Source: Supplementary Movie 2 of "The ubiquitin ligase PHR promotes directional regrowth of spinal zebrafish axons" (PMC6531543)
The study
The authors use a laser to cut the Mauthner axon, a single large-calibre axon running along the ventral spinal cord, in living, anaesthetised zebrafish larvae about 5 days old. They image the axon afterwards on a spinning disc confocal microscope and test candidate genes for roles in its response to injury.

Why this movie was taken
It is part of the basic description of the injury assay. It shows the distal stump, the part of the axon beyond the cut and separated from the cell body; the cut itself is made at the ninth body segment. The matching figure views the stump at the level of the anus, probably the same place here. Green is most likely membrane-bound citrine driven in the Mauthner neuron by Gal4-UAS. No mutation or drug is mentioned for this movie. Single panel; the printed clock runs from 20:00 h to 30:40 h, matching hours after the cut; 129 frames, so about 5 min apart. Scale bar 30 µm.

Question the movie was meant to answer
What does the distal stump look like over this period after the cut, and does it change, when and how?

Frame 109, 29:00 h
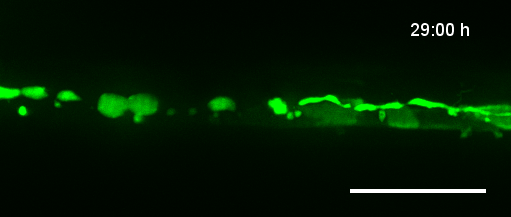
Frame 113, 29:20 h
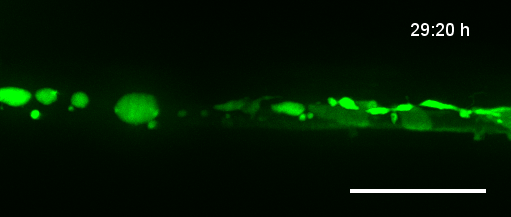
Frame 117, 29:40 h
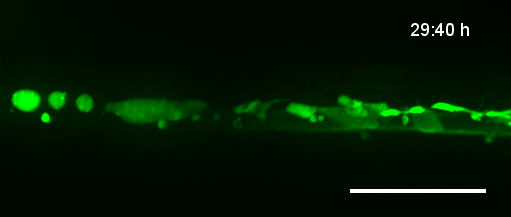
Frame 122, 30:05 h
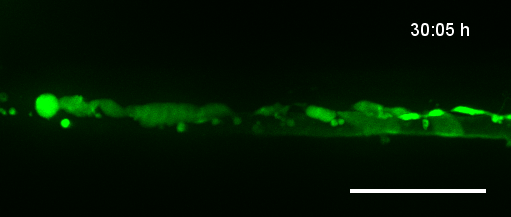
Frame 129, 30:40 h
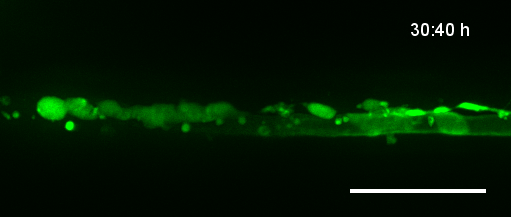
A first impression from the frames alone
A second wave: rounded fragments collapse in order, outward in both directions from near the first break. Seen: the small fragment between the bead and the paired stubs turns dim and ragged first (29:05). On one side the piece at the paired stubs follows (lengthened and dim by 29:20), then the arched piece (29:35). On the other side the fused bead collapses (29:30), then the next sphere (29:45), the next (by 29:50), and the largest fragment only widens and wavers after 30:15. The order follows distance from the first fragment, which lies next to the first gap (28:35), and not fragment size. By eye the spread is roughly 1 µm/min each way. Inference: either each sealed piece runs its own clock from when it pinched off, or collapse passes to neighbours through debris, a released factor, or a glial or phagocytic process moving along the axon's path. A two-way spread among already separated pieces is not predicted by a simple one-way Wallerian wave.

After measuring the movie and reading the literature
Rounded axon pieces collapse outward in one fish
In one severed zebrafish spinal axon, six of ten tracked pieces rounded up and then collapsed, starting at one piece and moving outward both ways over about 45 minutes, while one large sealed sphere and three pieces that may still have been joined did not, so a spreading signal is possible but not shown.

What cannot be tested comes first. This is one axon, no other movie shows a distal stump breaking (a check and captions), and nothing here reports membrane permeability, calcium or glia. Cause is therefore open.

After the cut, the distal stump breaks at about 28:35-28:50. The first reader saw the pieces then collapse in order, outward from one small fragment. For six of ten tracked pieces that is right: with drift removed, they collapse at frames 110, 111, 115, 116, 118 and 119, at distances 0, 12.5, 21.7, 24.4, 35.3 and 41.3 µm. Counting all ten, distance agrees with collapse time in 36 of 39 comparable pairs, p = 0.0042 by permutation, though the test was chosen after seeing the pattern. The piece at the paired stubs falls at 29:10, not 29:20. A side-stub bead in the same field stays steady, so bleaching or focus is an unlikely cause.

Four pieces had not collapsed by the end, 40-60 minutes after the fitted 0.8 µm/min predicts. I first read these as evidence against spreading. Rechecking weakens that: the two nearest on the right remain bridged to each other, and the third is bridged on its outer side, so none is shown to be a sealed fragment. One counter-example stands. The largest sphere on the left is separated from its neighbour by a dark gap, later lies flush with that neighbour's collapsed material, and stays essentially round, widening only slightly at the end.

Five of the six collapsing pieces had clearly rounded first; the first reached only aspect ratio 1.32. But rounding predicts collapse no better than distance (35.5 against 36 pairs), and one sphere dims gradually for almost an hour before it deforms. I narrowly favour a local terminal step with graded timing over a signal passed between pieces. Membrane failure is inference, and a spread restricted to sealed, rounded pieces is not excluded.

The paper reports fragmentation and its time; Fig. 1h shows about frame 106, before the collapses. Figs 4 and 6 and Supplementary Figs 1 and 2 do not show them.

The nearest work I opened, on zebrafish lateral-line spheroids, describes shrinking, breakdown and disappearance with no obvious relation of fate to location (PMC11581001); rupture with release of degeneration-promoting material is known in culture (PMC7508847). What remains new is the outward order of collapse times in this single axon. Several larvae, faster stacks, a permeability dye and a glial label would decide it.

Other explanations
1) Collapse passes between pieces by contact, debris or a released factor. For: 6 of 6 in distance order, 36 of 39 pairs, p = 0.0042 post hoc; S1 deforms in the frame when the bead's material meets it (117-118); unsealed right-hand pieces do not contradict it. Against: S3 is sealed from S2, touched, and uncollapsed through 129; S2 fell while a gap to S1 remained; side-stub beads persist (perhaps another compartment). About 0.25.
2) Fixed clock from pinch-off. Against: breaks largely within frames 104-107, delays about 25-65 min. About 0.05.
3) Glia or phagocyte moving along. No glial label. Against: bead stays in line with steady sum. F0's thinning and filaments fit engulfment. About 0.1.
4) Chance order: low by permutation but post hoc, non-independent, n = 1. About 0.1.
5) Focus, drift, bleaching: about 0.05; steady side-stub argues against, projection status for this movie is unstated.

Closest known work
Nearest: PMC11581001 (opened, passages), zebrafish lateral-line axons: spheroids shrink, break down or disappear uniformly and can outlast fragmentation; authors saw no obvious relation of fate to location, size or signal. What is left as new: an outward order of collapse times among six pieces of one central axon; fate versus location is not the same test as time versus distance.
PMC7508847 (opened, passages): mouse axon spheroids rupture in vitro and release degeneration-promoting material; same kind of event and a possible mechanism, no spatial order in passages read.
PMC3780720 (opened, passages): zebrafish lateral-line fragmentation is distal-to-proximal, synchronous or saltatory; concerns breaking.
PMC549193 (opened, passages): mouse fragmentation wave along continuous axons, direction depends on lesion.
PMC8612704 (opened, passages): calcium influx and membrane-integrity loss before fragmentation.

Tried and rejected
My own earlier claim that three right-hand pieces were spared separated fragments: withdrawn, R2-R3 remain bridged and R4 is bridged on one side. Rounding as a better predictor than distance: not supported (35.5 vs 36 of 39 pairs). Uniformly abrupt collapse: not supported, S1 dims gradually. First gap measure was contaminated by side-stubs and replaced. Area as predictor: weak (0.43). Fixed pinch-off delay: rejected. Contact as sufficient: against, by S3. Focus or bleaching as main cause: unlikely. Searches gave no report of ordered collapse among separated fragments, by titles and abstracts.

